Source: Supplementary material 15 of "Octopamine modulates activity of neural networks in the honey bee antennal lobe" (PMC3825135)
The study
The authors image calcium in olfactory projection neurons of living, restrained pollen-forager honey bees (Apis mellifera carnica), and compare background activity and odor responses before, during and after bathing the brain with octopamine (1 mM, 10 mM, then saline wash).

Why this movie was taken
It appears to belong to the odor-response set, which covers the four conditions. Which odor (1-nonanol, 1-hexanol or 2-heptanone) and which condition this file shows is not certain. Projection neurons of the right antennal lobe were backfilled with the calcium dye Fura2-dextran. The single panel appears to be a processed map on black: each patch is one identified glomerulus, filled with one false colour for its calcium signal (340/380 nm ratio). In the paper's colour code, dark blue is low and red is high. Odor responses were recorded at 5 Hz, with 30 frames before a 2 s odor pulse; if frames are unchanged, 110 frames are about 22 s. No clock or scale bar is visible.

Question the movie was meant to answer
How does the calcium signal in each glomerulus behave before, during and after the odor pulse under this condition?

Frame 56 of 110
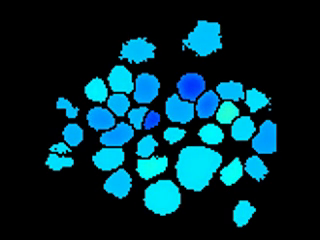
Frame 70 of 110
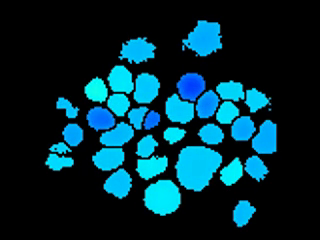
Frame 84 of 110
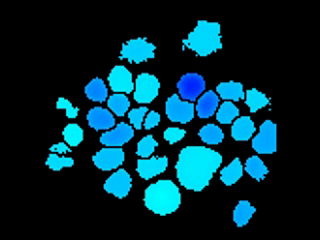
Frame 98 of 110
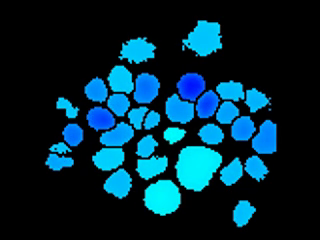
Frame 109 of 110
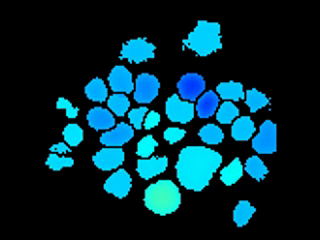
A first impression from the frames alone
Two odor-excited glomeruli become the lobe's lowest and stay so to the end. Seen: both rise clearly at frame 32. The round one is lowest by frame 53, the oval joins it by about frame 62, and neither regains its pre-odor level by frame 109. A third glomerulus touching the round one stays much closer to its earlier level. Known: post-odor inhibition occurs in bee projection neurons, but usually resolves faster than this. Inference: slow inhibition, a calcium-activated potassium current, lasting receptor silence, or local baseline drift or movement. The sign change from excitation to long suppression in the same two glomeruli makes it more than a lack of response.

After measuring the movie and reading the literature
Two odor-excited glomeruli fall below rest for seconds
In one recording from a honey bee's smell centre, 2 of 23 odor-excited processing units, lying side by side, sank below their resting calcium level after the odor and stayed there until the recording ended about 11 seconds later, a pattern the source paper already plots for another odor.

What could not be tested comes first: there were no separate 340 and 380 nm traces, no usable no-odor trial, and no second pre-treatment hexanol trial. The one same-odor recording opened, after wash, does not show the effect. The account rests on one trial in one bee.

The reader's observation holds. Of 33 glomeruli, 23 were excited by the odor; 2 of those 23 then spent at least 91% of frames 53-109 below their lowest pre-odor frame. The round one rises from 0.325 to 0.499 on the colour scale and then sits about 0.13 below its starting level. The oval neighbour rises from 0.328 to 0.581 and then sits about 0.10 below. The other 31 change by -0.015 +/- 0.020. The effect is graded: a looser rule gives 4 of 23. The touching third glomerulus falls little, but was barely excited and is not a matched comparison. The oval returns to its pre-odor range in about 9% of late frames.

Is it neural? The drop follows the odor response, plateaus, has no falling pre-odor trend, and is not shared by nearby glomeruli. That argues against bleaching and broad movement. Against my reading, slow late drifts, upward and broad, occur in two other recordings; the two glomeruli are adjacent and co-vary late (r=0.67); and the wash trial lacks the effect. Local movement remains possible. I put a genuine undershoot at about 70%.

Does it repeat? In these glomeruli, 0 of 3 distinct other odor recordings. After wash both are excited and end above rest. Heptanone does not excite the oval and barely changes the round one late. In the 1 mM recording the round one is inhibited during odor and recovers. The file captioned 1 mM hexanol is the same recording as the one captioned 1-nonanol, a labelling error in the supplement.

Is it new? The kind is not. Fig 3a plots, for heptanone, rows that are excited and then dark blue for many seconds, and its caption mentions long-lasting inhibitory responses. In the heptanone movie, the strongest responder, glomerulus 18, also ends below rest, more weakly. Paoli and colleagues (PMC11377060) name excitatory-then-inhibitory profiles in bee projection neurons. Only the hexanol time course, shown in the paper as 3 s means, is left as a new instance.

The mechanism is untested. A stronger responder undershoots less, so response size alone does not explain it. This is a clear single example of an ordinary phenomenon.

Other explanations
1. Local baseline drift or tissue movement, about 25%. For: slow late drift exists here (wash: late change versus x, r=0.73; the 1 mM recording also rises late); 8 and 12 are adjacent and late traces correlate (0.67, versus 0.07 pre-odor); absent in the same-odor wash trial; the raw film, of unproven field and condition, loses brightness unevenly (-14% to +0.8%). Against: neighbours 14, 10 and 16 do not follow; the drifts seen elsewhere are upward and broad; the fall follows the odor response and plateaus.
2. Bleaching, about 3%. Against: a ratio dye should largely cancel it, and others change only -0.015.
3. Display or normalisation artefact, about 2%. Each trace is referred to its own pre-odor mean (Methods), which cannot create a change relative to that mean; no saturation.
4. If real, lateral inhibition versus calcium-activated potassium current versus receptor silence: cannot tell. On-response strength predicts the undershoot only weakly (r=-0.27); the stronger responder 18 undershoots less (about -0.05). This argues weakly against one activity-scaled current common to all glomeruli.

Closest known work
PMC3825135 (source, opened): same preparation and dye, long post-odor suppression plotted in Fig 3a, including in initially excited rows; differs in odor and does not comment on the sign switch. PMC11377060 (Paoli et al., eLife 2024, opened by passages): nearest independent result; bee projection neurons, averages of 20 trials, names excitatory-then-inhibitory (group 5) and short-excitation-then-inhibited (group 8) profiles; almost 50% of responses persist or change direction after offset. Differs in 5 s odor and two-photon imaging; I did not see how long its group 5 lasts. PMC5960692 (Lüdke et al. 2018, Drosophila, opened by passages): post-odor responses in receptor and projection neurons; species differs, no matching duration seen. Left as new: only the instance, two particular glomeruli with hexanol in one trial.

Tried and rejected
Neighbour prediction and x/y gradient for drift: no lobe-wide drift of matching size in the main movie, though late change has a moderate y gradient (r=0.40). On-response strength as predictor: weak (r=-0.27). No-odor control with MOESM17: raw greyscale (mask overlap 0.08), so the glomerular null printed in a check is meaningless and was discarded. Registration of that film: shifts at most 0.3 px, brightness median -7.7%, but one channel and not shown to be the same field. MOESM14 as hexanol repeat: rejected, since it duplicates MOESM6 (mean pixel difference 0.95 versus 10.9 between different recordings), so at least one odor caption is wrong. The caption '2-hexanol' also disagrees with 1-hexanol in the paper. The 10 mM hexanol movie was not opened (limit of five reached).

